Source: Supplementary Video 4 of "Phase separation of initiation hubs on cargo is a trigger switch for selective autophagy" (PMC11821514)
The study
The authors ask how the autophagy machinery assembles on cargo in budding yeast and human cells, and how the binding between cargo and its receptor affects this. One yeast cargo is the Ape1 complex, which is bound by the receptor Atg19; the receptor in turn recruits the scaffold protein Atg11.

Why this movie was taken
It is one of twelve example time-lapses (Videos 1–12) of Atg11 at the Ape1 complex in living, mid-log phase yeast. Cells express GFP–Atg11 (green), BFP–Ape1, and extra untagged Ape1 induced with 50 µM CuSO4 to enlarge the cargo. In some of these experiments the cells also carry Vac8-mCherry. Only green is visible in the frames supplied, so the cargo itself is not seen. Single very small crop (24 by 24 pixels), no labels, clock or scale bar. The methods give 20 s between frames for the time-lapses used for kymographs; this probably applies here but is not stated for this file. About 36 distinct frames.

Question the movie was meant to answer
How is the GFP–Atg11 signal arranged, and does its arrangement, shape or brightness change or stay the same over time?

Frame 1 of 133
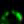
Budding yeast make the aminopeptidase Ape1 as a precursor that packs into a dense cytosolic condensate, which the receptor Atg19 coats and selective autophagy delivers to the vacuole. In earlier work, phosphorylated Atg19 recruits the scaffold Atg11, which brings in Atg9 vesicles and the Atg1 kinase so that a phagophore can form against the cargo; clustered Atg11 binds Vac8 and so ties this assembly to the vacuole (PMC8664900). Extra Ape1 enlarges the condensate here, so the position of Atg11 on its surface can be resolved. The experiment asks whether receptor-bound Atg11 stays spread out or gathers into an initiation site, which probably depends on how freely Atg19 can move on the cargo.

GFP–Atg11 is already unevenly distributed. It lies along a broken arc around a signal-poor interior, as expected if Atg11 binds the surface of the Ape1 complex without entering it, although the cargo is not visible to confirm this. The arc is only part of a ring: Video 3 of this study, whose Atg11 pattern matches this one, shows the ring closing below the field, with its brightest Atg11 where it touches what is presumably the Vac8-marked vacuole. The elongated patch that dominates here is therefore on the far side from the vacuole. It may be a pre-assembled cluster of initiation factors, but one frame cannot distinguish a stable assembly from a passing one. Smaller, dimmer clusters dot the rest of the arc, near the resolution limit.

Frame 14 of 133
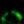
Atg11 keeps its uneven arrangement on the presumed Ape1 surface. The dominant patch holds the same flank and follows the same curve, and the smaller clusters stay at nearly the same places along the arc. If frames are 20 s apart, this covers only about a minute, but it already argues against the patch being a very brief encounter. Staying put for a minute does not show that the receptor is immobile. In work on this pathway, Atg19 binds Ape1 weakly and forms a mobile layer on which Atg11 condenses into separate clusters (PMC12674472), so multivalent Atg11 contacts could hold a cluster together while its molecules keep moving; nothing here measures either.

The amounts in each cluster do shift modestly. The main patch dims and its far end fades, while the scaffold between it and the neighbouring cluster briefly brightens into one continuous stretch. On the opposite flank, the lower cluster brightens while the upper one dims. Bleaching alone would not brighten a cluster, so Atg11 exchange or local redistribution is possible, although a slight tilt or focus change of the complex could do the same.

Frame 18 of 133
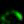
Atg11 stays concentrated in the same flank patch, which now regains signal along its length, including the far end that had faded. The earlier dimming was therefore a fluctuation, not the start of disassembly, and bleaching cannot be its main cause.

Over the same interval, probably a single 20 s step, the small cluster next to the patch and the upper one on the opposite flank become fainter, while the lower opposite cluster holds its place. Between the two fading clusters a faint band of Atg11 now spans the gap, so the coat can extend thinly there. Atg11 may be shifting from weak clusters into the patch, where denser contacts could retain it better. However, no cluster is seen travelling along the arc, and exchange with cytosolic Atg11 or a small tilt or focus change would look much the same.

What persists is the position: the patch has neither dispersed around the presumed cargo surface nor rounded up, which fits a retained cluster whose amount fluctuates.

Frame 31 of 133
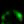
Atg11 thins from the two ends of the flank patch, leaving a compact bright core with dimmer shoulders. The core is no brighter than before, and the patch as a whole loses close to a fifth of its signal, so this is loss or dimming of the shoulders and not scaffold drawn into a focus. The shortened form appears in the first step and lasts the two that follow, about 40 s at the assumed spacing. Release to the cytosol fits, but the patch's length has fluctuated before, and a slight tilt of the complex could also shorten it. It still follows the curve of the presumed cargo surface, and the small neighbour next to it fades as well.

On the opposite flank, the upper cluster recovers while the lower one dims and then brightens again, along with the signal below it. This weakens my earlier suggestion that the patch drains the weak clusters, since these regain signal while the patch is losing it. Atg11 exchange at fixed sites fits better, although focus changes could contribute. The faint band across the gap fades and the clusters stay separate, so there is still no coalescence into one site.

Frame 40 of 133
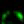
Atg11 spreads its dense core back along the flank patch, so the compaction I noted last time was a fluctuation and not the start of rounding into one focus. The bright region lengthens along the presumed cargo curve in the first step and is brighter in the second, while the patch as a whole stays on its flank. A stable site whose internal scaffold density rearranges or exchanges would behave this way.

On the opposite flank, Atg11 first forms a continuous band between the lower and upper clusters as the signal below them fades. One step later, the lower cluster is distinct again, slightly nearer the upper one, and the signal below has returned. The weak clusters may therefore be less firmly fixed than I suggested, shifting locally along the surface, although a small tilt of the complex could also explain this brief bridging. Atg11 still does not gather across the signal-poor gap between flanks.

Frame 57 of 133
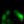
Atg11 keeps its main assembly on the same flank of the presumed cargo while its internal distribution keeps fluctuating. Over roughly a minute and a half at the assumed spacing, the patch shortens into a broader, compact core, stretches along the curve again, then ends smaller and somewhat dimmer with its densest part farther from the gap. This repeated, reversible change fits local exchange or rearrangement of scaffold at a retained site better than progressive coalescence.

On the opposite flank, Atg11 again briefly bridges the two weak clusters before they separate. The lower one dims and finishes farther from the upper one, undoing its earlier approach, while the upper cluster stays put and brightens. Such limited back-and-forth suggests the clusters are confined rather than rigidly fixed. A whole-complex drift would have moved both, though tilt or focus could still contribute.

A faint signal inside the arc, near the lower cluster, is probably Atg11 on cargo surface above or below focus, but is too weak to call a new site.

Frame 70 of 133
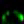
Atg11 becomes denser at the end of the flank patch farthest from the gap, continuing the small shift noted last time. Over about a minute at the assumed spacing, the patch first extends that way along the presumed cargo curve. Its shoulder toward the gap then brightens briefly, and in the last step that shoulder fades while a bright core forms in the far part. Scaffold may be redistributing within the patch or exchanging faster at one end, but the displacement is near the resolution limit and a slight rotation of the complex could mimic it. Earlier cores have also dispersed again, so this is not yet maturation.

On the opposite flank, the lower cluster weakens, recovers with another brief bridge to the upper one, then separates. This recurrence supports confined clusters that fluctuate without fusing. The faint signal inside the arc is lost in the first step, so it gives no support for an additional site.

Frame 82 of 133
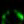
Atg11 loosens its dense core at the far end of the flank patch and spreads back toward the gap, so the concentration seen last time was another reversible fluctuation rather than maturation into a compact focus. The loosening starts in the first step, probably within 20 s: the core dims somewhat and the patch lengthens. It stays stretched along the presumed cargo curve in the second step, and in the third the gap-facing shoulder fills in as the far tip recedes. The patch was linked to its small neighbour by a faint continuous band, and that neighbour dims as the shoulder brightens. Local transfer between them is possible, but exchange with cytosolic Atg11 would look similar.

On the opposite flank, the lower cluster dims, then recovers as a tighter spot while the upper one fades. Both end slightly shifted in the same direction as the main patch, so a small movement of the whole complex probably contributes to this last step. Drift alone would not redistribute brightness within the patch, although tilt could. The sites still do not fuse.

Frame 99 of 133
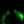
Atg11 shortens into the outer part of the flank patch within one step and stays compact there for two more, while the link toward the gap thins. The core is not brighter than before, and the patch as a whole loses about a fifth of its signal over these steps, so scaffold is being lost from the patch rather than gathered into a denser focus. In the last step, about 80 s into the interval at the assumed spacing, the patch regains this signal: scaffold reappears along the link and the small neighbour, which had faded, returns as a distinct spot near its old place. Neighbour, link and core brighten together, so the local transfer I suggested last time is less likely; exchange with cytosolic Atg11 at favoured sites fits better, though tilt or focus could contribute.

On the opposite flank, the upper cluster recovers and persists. The lower one dims, briefly tightens and brightens, then fades into a band continuous with the signal below. Opposite changes in neighbouring clusters show that bleaching cannot be the only cause, and the gap between flanks remains.

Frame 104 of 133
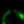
Atg11 retreats into the outer part of the flank patch in a single step, probably 20 s, and the patch loses about a third of its signal. The link toward the gap nearly disappears and the small neighbour fades with it, while the core persists, smaller and slightly dimmer. Core, link and neighbour all lose signal, so scaffold from the link has not visibly concentrated in the core. Net release to the cytosol or a slight tilt of the complex fits better than inward transfer, and the link has recovered from similar losses before. The patch now reaches the limit of the field, but Video 3, which shows all of it, has the same loss.

On the opposite flank, Atg11 now forms one continuous curved band from the upper cluster through the lower one to the signal below, with little dip between them. This is the most even band so far. The weak clusters may therefore be density fluctuations in a thin, receptor-bound coat rather than the separate fixed sites I favoured earlier. Even so, the scaffold neither crosses the gap nor gathers into one focus, and the main asymmetry persists.

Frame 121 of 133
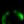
Atg11 spreads again along the flank patch, but the patch regains only its length and not the signal it lost when it retreated to the outer core. Over about 80 s at the assumed spacing, the core first lengthens, then becomes shorter and dimmer. It then broadens, and finally forms a band following the presumed cargo curve toward the gap. Its total signal stays well below the level before the retreat throughout. GFP in the other cells of this series also falls steadily, so bleaching probably accounts for much of the slow decline, with the quicker ups and downs on top of it. The small neighbour returns with the first lengthening, fades with the shortening and reappears near its old place as the patch extends. These parallel changes again argue against a simple trade between the two; binding and release of cytosolic Atg11 could explain them, as could focus.

On the opposite flank, the continuous band separates, rejoins and separates again, leaving the upper cluster a distinct spot closer to the lower signal. The neighbour across the gap moves much less, so whole-complex drift alone is unlikely, though tilt could contribute. Breaks and bridges in the same strip support a thin coat of fluctuating density. Atg11 still favours one flank and leaves the gap largely empty.

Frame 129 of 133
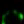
Atg11 contracts from the band into a compact core on the same flank, now the smallest and dimmest patch of the recording. Over about 40 s at the assumed spacing, the patch first brightens at its middle and draws away from its neighbour, then loses its gap-facing shoulder and over a quarter of its signal, leaving a dimmer core in the outer part. The small neighbour shifts briefly away from the patch and returns near its old place, broader but still separate.

On the opposite flank, Atg11 keeps a thin bridge to the upper cluster at first. That cluster then fades almost completely while signal lower on the strip brightens. Scaffold could have moved along the coat, toward the side nearer the vacuole, or exchanged with the cytosol; tilt or focus could also contribute.

Over roughly 10 minutes at that spacing, Atg11 in this field has neither coalesced into one focus nor spread evenly, while its total signal has fallen by a little over 40%. Other cells of the series lose about as much GFP, so bleaching can explain most of that fall. The patch loses somewhat more than the rest, about half its signal, so some scaffold may really leave it. What lasts is where the patch sits, so Atg11 is retained locally; whether Atg19 beneath it is fixed or mobile is not measured.

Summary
Budding yeast package the Ape1 precursor into a condensate that Atg19 coats. In earlier work, Atg19 recruits Atg11, which gathers Atg9 vesicles and Atg1 kinase to start a phagophore. Excess Ape1 enlarges the cargo here, so GFP–Atg11 can be placed on its presumed surface.

Atg11 formed a broken arc from the start, with one dominant patch on one flank, weaker clusters elsewhere and a nearly empty gap. Video 3 of the study, whose Atg11 pattern matches this one, shows that the field holds only the upper part of a ring and that the patch faces away from the vacuole. At the assumed 20 s spacing, the patch had shortened to a compact core by about 2.5 min (frame 31), then partly re-extended. It was densest in its outer part at just over 5 min (frame 70), loosened, shortened again and regained its link and neighbour by about 7.5–8 min (frame 99). It then lost about a third of its signal in one step (frame 104) and only partly recovered. At about 10 min it was smaller and dimmer than at any earlier time (frame 129). The opposite flank alternated between separate clusters and a continuous strip. The total signal fell by a little over 40%, much as GFP falls in the study's other cells, so bleaching probably explains most of that. No phagophore or enclosure is visible.

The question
The movie answers this partly. Atg11 is arranged as an uneven, broken arc with one dominant elongated patch and several weaker clusters (frame 1). The arrangement lasts to frame 129. Within it, the patch lengthens and shortens reversibly (frames 31, 70 and 99) on top of an overall dimming, and weak clusters fade, recover or bridge. The upper opposite cluster is nearly lost at frame 129, while signal lower on that strip is bright. Atg11 in this field neither coalesces into one focus nor spreads evenly. The strongest accumulation on the ring, at the vacuole, lies outside it and is seen only in Video 3. The cause remains open: cargo is unseen, the interval is assumed, and tilt or focus could produce some changes. Atg19 mobility is not measured; separate, lasting clusters are also what a weakly bound, mobile receptor layer is reported to support (PMC12674472).

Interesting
First, the main patch ends farther from the opposite flank than it began (compare frames 1, 70 and 129). Cargo growth is an unlikely reason: in Video 3 the Atg11 ring widens by only about 3%, below what can be resolved. The ring drifts slightly, and the patch also slides several degrees around it while the vacuole contact does not follow. I am moderately confident that this is local redistribution. Three-dimensional imaging of BFP–Ape1 with Atg11 would separate sliding from rotation.

Second, the gap stays nearly free of Atg11 while both sides fluctuate, apart from faint bridging early on (frames 10 and 18). It lies away from the vacuole, so the vacuole does not shield it. It could lack active Atg19 or be covered by another membrane such as the ER. I am fairly sure the gap persists, but unsure why. Imaging tagged Atg19 with an ER marker, or correlative electron tomography, could separate these explanations.

Third, the patch and its small neighbour sometimes brighten or fade together, as with the regained link at frame 99 and its loss at frame 104. Over the whole movie this tendency is weak and could be chance, so exchange with cytosolic Atg11 is only a suggestion, and focus could do the same. Bleaching only the patch and following recovery there and in the neighbour, with BFP–Ape1 as a focus reference, would test this.

